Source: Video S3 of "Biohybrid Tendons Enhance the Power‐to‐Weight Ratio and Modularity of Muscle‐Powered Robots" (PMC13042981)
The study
The authors bond tough PVA:PAA hydrogel strips (synthetic tendons) to both ends of a strip of engineered skeletal muscle, mount this unit on the pins of a flexure skeleton, and measure how far stimulated muscle moves a mobile pin.

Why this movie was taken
It tests stimulation frequency. The muscle is grown from mouse C2C12 myoblasts expressing the light-sensitive channel ChR2[H134R] and a TdTomato tag, in fibrin/Matrigel. The stimulus is 470 nm blue light at 1, 4, 10, 20 and 40 Hz, 20% duty cycle (pulses of 200, 50, 20, 10 and 5 ms). Filmed by phone through a stereoscope under overhead light; blue or cyan in the picture is stimulation light, not a marker. Single view; many frames are repeats. Flexure pins are 1000 µm in diameter; no scale bar or clock is seen, and frame interval is not stated.

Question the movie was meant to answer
How does the movement of the muscle-tendon unit depend on the frequency of light stimulation?

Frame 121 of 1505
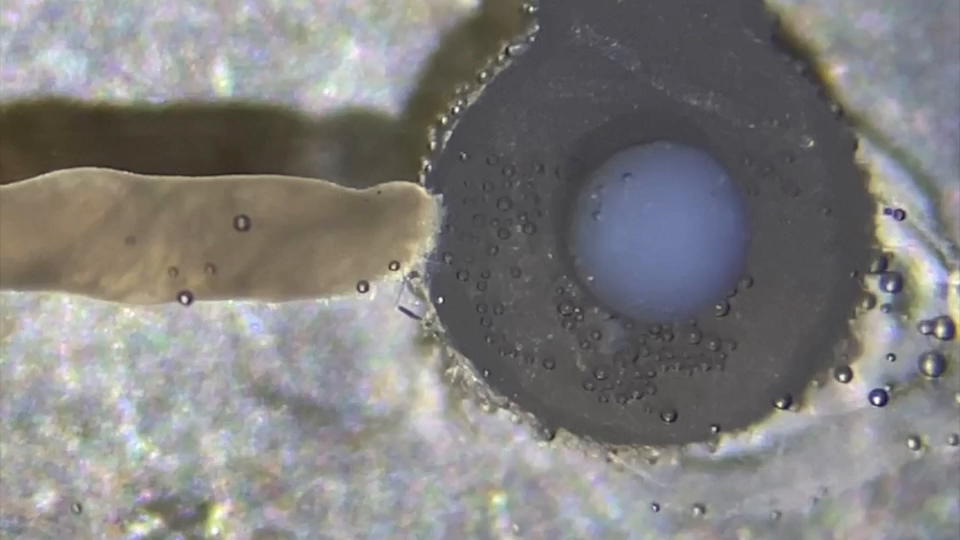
This is engineered skeletal muscle at rest between its anchors, about to be paced at 1 Hz, as the card just before this view announces. C2C12 myoblasts, fused into multinucleate myotubes within fibrin/Matrigel, normally shorten when blue light opens ChR2[H134R]: cation entry depolarises the membrane, the sarcoplasmic reticulum releases calcium, and myosin pulls on actin until calcium is pumped back. The hydrogel tendons carry that force to the flexure, whose elastic recoil restretches the muscle.

The tan, translucent strip is probably the muscle. It ends at the dark, rounded body that I take to be the flexure's mobile end, with the pin as the pale disc at its centre. The clear material around the far side may be hydrogel tendon, but the muscle-tendon bond cannot be made out with confidence, nor can single myotubes.

The experiment asks when twitches begin to fuse. At 1 Hz there should be time to relax; at 20 to 40 Hz calcium may not clear between pulses, giving a sustained pull with little ripple. Because duty cycle is fixed, pulses also shorten as frequency rises, so each may recruit fewer myotubes.

The muscle now looks straight and unbuckled, consistent with resting tension between its anchors. No blue wash covers the tissue, so it is probably unstimulated, though one frame cannot show whether it is relaxed.

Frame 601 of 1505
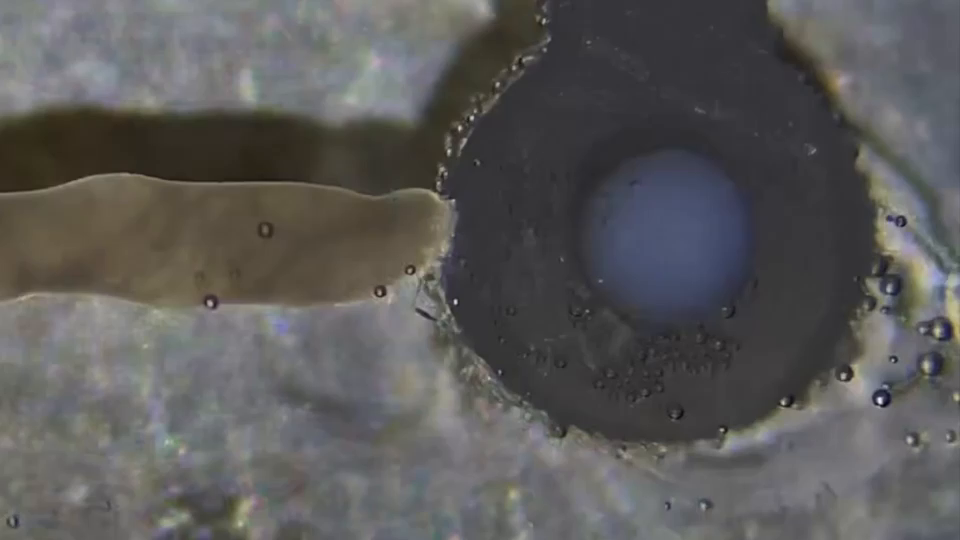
The muscle twitches with each light pulse at 1 Hz, and at 4 Hz it no longer has time to relax. In the 1 Hz run, each of the four pulses seen in full makes the myotubes shorten and pull the pin, the dark body and its clear rim toward the muscle while the floor beneath stays still. Taking the pin as 1000 µm across and the 1 Hz spacing as one second, the pin moves about 25 µm within 0.1 to 0.2 s of the light coming on. It recoils to within 1 to 2 µm of rest before the next pulse, as expected if calcium is pumped back and the flexure restretches the tissue. A fifth pulse is cut off by the end of the run.

The muscle's attached end travels farther, about 35 µm, and sideways as well, so some shortening is probably absorbed before it reaches the pin. Tissue farther from the attachment barely shifts along the strip, placing much of the shortening between these two regions.

Under 4 Hz the pull swings between about 28 to 32 µm at its peaks and 14 to 17 µm in its troughs, averaging about 20 µm. It rises roughly every quarter second, including after pulses the camera hardly records. This is partial fusion: each twitch starts before the last has decayed. Frame 601 catches a trough, with the muscle still holding about 17 µm. No tearing is visible.

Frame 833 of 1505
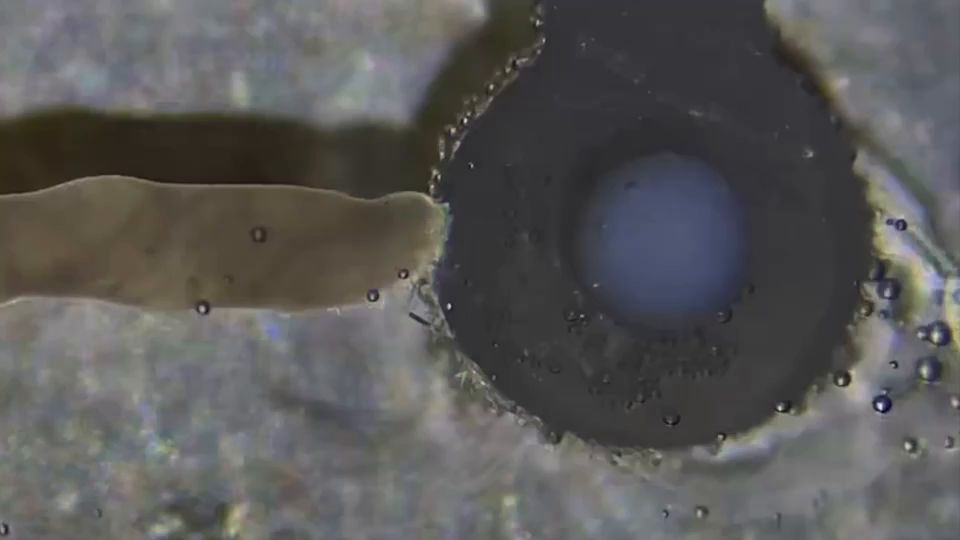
The muscle is now contracting under 10 Hz light, as the card before this run announces, and it holds a sustained pull. After about 1.3 s at rest, the pin and dark body move toward the muscle over roughly 0.2 to 0.4 s and then stay displaced by about 20 to 25 µm, while the floor stays put. At frame 833 the displacement is about 23 µm, so the tissue is not resting even though no blue wash is seen. Pulses of 20 ms can escape the camera, and the general dimming of the picture starts together with the pull.

The pull is steadier than at 4 Hz: its low points stay near 20 µm. With only 80 ms of darkness between pulses, calcium and crossbridges probably cannot fall far before the next depolarisation, so twitches sum into a nearly fused contraction. A small ripple at the pulse rate could be missed at this sampling.

The sustained displacement is no larger than the 1 Hz twitch or the 4 Hz peaks, although it is close to the upper end of the 4 Hz range throughout. The muscle's attached end again moves farther than the pin, about 40 µm at most. The strip also thickens by about 10 to 20 µm near that end as it shortens, consistent with constant tissue volume, and bows slightly to one side. It remains attached and intact.

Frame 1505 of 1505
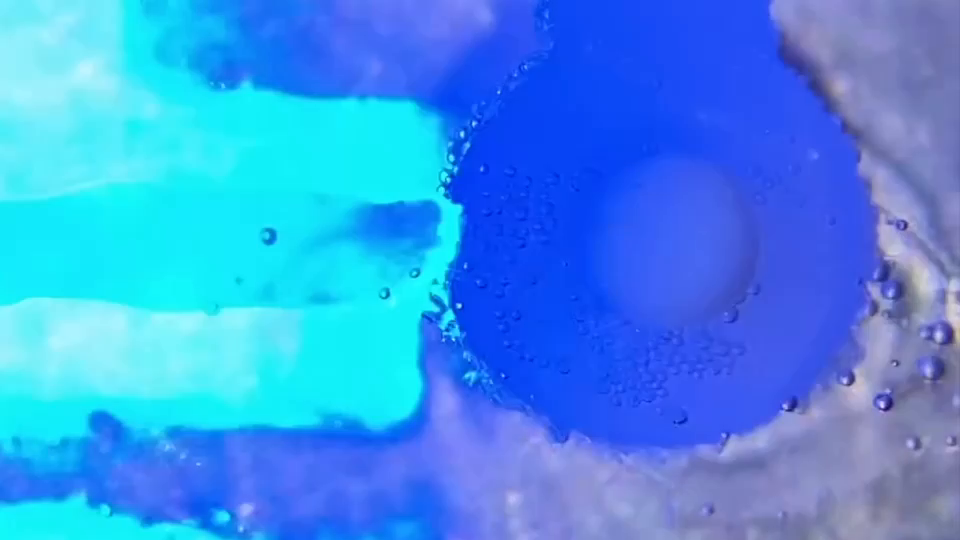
The muscle still contracts at 20 and 40 Hz, but the pull is much smaller. At 10 Hz it held on to the end of that run, the attached end easing from about 40 to 30 µm while the pin slipped only slightly, to about 21 µm. At 20 Hz the tissue pulls the pin about 13 µm within a third of a second, then sags to about 8 to 9 µm by the end of the run, with no clear ripple. At 40 Hz it makes a brief pull of about 10 µm and settles within a few tenths of a second near 5 to 6 µm, which it roughly keeps to the last frame. The floor does not follow either step.

Fusion alone should keep or raise force, so something else is lowering it. In mouse soleus with the same channel, slow closure of ChR2[H134R] above 40 Hz stops the membrane repolarising between pulses, which limits calcium release and weakens the tetanus (PMC4475236). That may be happening here, and immature myotubes could be affected at lower rates. The pulses have also shortened to 10 and then 5 ms, so fewer or deeper myotubes may reach threshold. Fatigue is a third possibility if the runs were recorded in the order shown.

Light appears continuous on camera at 40 Hz because pulses only 25 ms apart blend. The strip remains attached; the bright seam at its end is probably scattered light.

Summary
The system turns light into pull, and the pull depends on pulse rate. ChR2 depolarises myotubes, calcium release lets myosin shorten them, and the force displaces the pin, whose flexure restretches the muscle. Cards name five runs: 1 Hz (frames 121 to about 302), 4 Hz (424-602), 10 Hz (724-902), 20 Hz (1024-1205) and 40 Hz (1327-1505). Each opens with one to two seconds of rest.

At 1 Hz the muscle gives separate twitches and relaxes almost fully. At 4 Hz twitches partly fuse. At 10 Hz they form a steady, nearly fused pull. At 20 and 40 Hz the pull is steady but small, and it fades. The floor stays still while the dark body, pin and clear rim move together, so this is contraction rather than a shift in view. The clear rim is probably hydrogel tendon. No tearing is seen.

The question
Pin displacement falls at high frequency, while its ripple disappears. Taking the pin as 1000 µm and 30 frames as one second, displacement is about 25 to 28 µm at the peak of each 1 Hz twitch. At 4 Hz it swings between about 14 and 32 µm. It is about 20 to 25 µm and sustained at 10 Hz, about 13 falling to 8 or 9 µm at 20 Hz, and about 10 settling to 5 or 6 µm at 40 Hz. Scale adds perhaps 10% uncertainty. Only every third frame was measured, so the highest peaks and any ripple at 10 Hz and above may be missed.

The largest peaks are therefore at 4 Hz, and the best sustained pull is at 10 Hz. In Video S2 the pin likewise returns nearly to rest at 1 and 2 Hz but not at 4 Hz, where its peaks are again the largest. In related C2C12 muscle, 1 and 4 Hz are described as separate twitches and 10 Hz as near-tetanic (PMC13247415); here 4 Hz already shows incomplete relaxation of the loaded pin. Elastic or viscous delay in the skeleton and tendon could contribute to that, so fusion of displacement does not prove fusion of calcium. This is one unit, with one run per frequency.

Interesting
1. Pull drops from 10 to 20 Hz instead of reaching a plateau. In mouse soleus expressing this channel, the highest average force came at 30 Hz with 5 ms pulses (PMC4475236). The cultured tissue may repolarise or refill calcium stores more slowly, receive too short a pulse, or be fatigued by earlier runs. The drop is clear; the cause is not. Randomise the order, hold pulse length fixed, and record membrane voltage and calcium.

2. The muscle's end moves about 35 to 40 µm when the pin moves about 25 µm. Stretch of the hydrogel tendon or its bond could absorb the difference, though tilt or a difference in height could contribute. Confidence is moderate. Track beads through the tendon from the side and repeat with stiffer gels.

3. The end of the strip near the attachment stays darker under light, yet tissue there does not visibly stretch as the muscle pulls: it is carried along and shortens slightly, if at all. This argues against a soft, passive segment there. Shading, denser tissue or a tendon overlap could still make the dark patch. Confidence is moderate. Map TdTomato and calcium along the strip, then move the light spot.

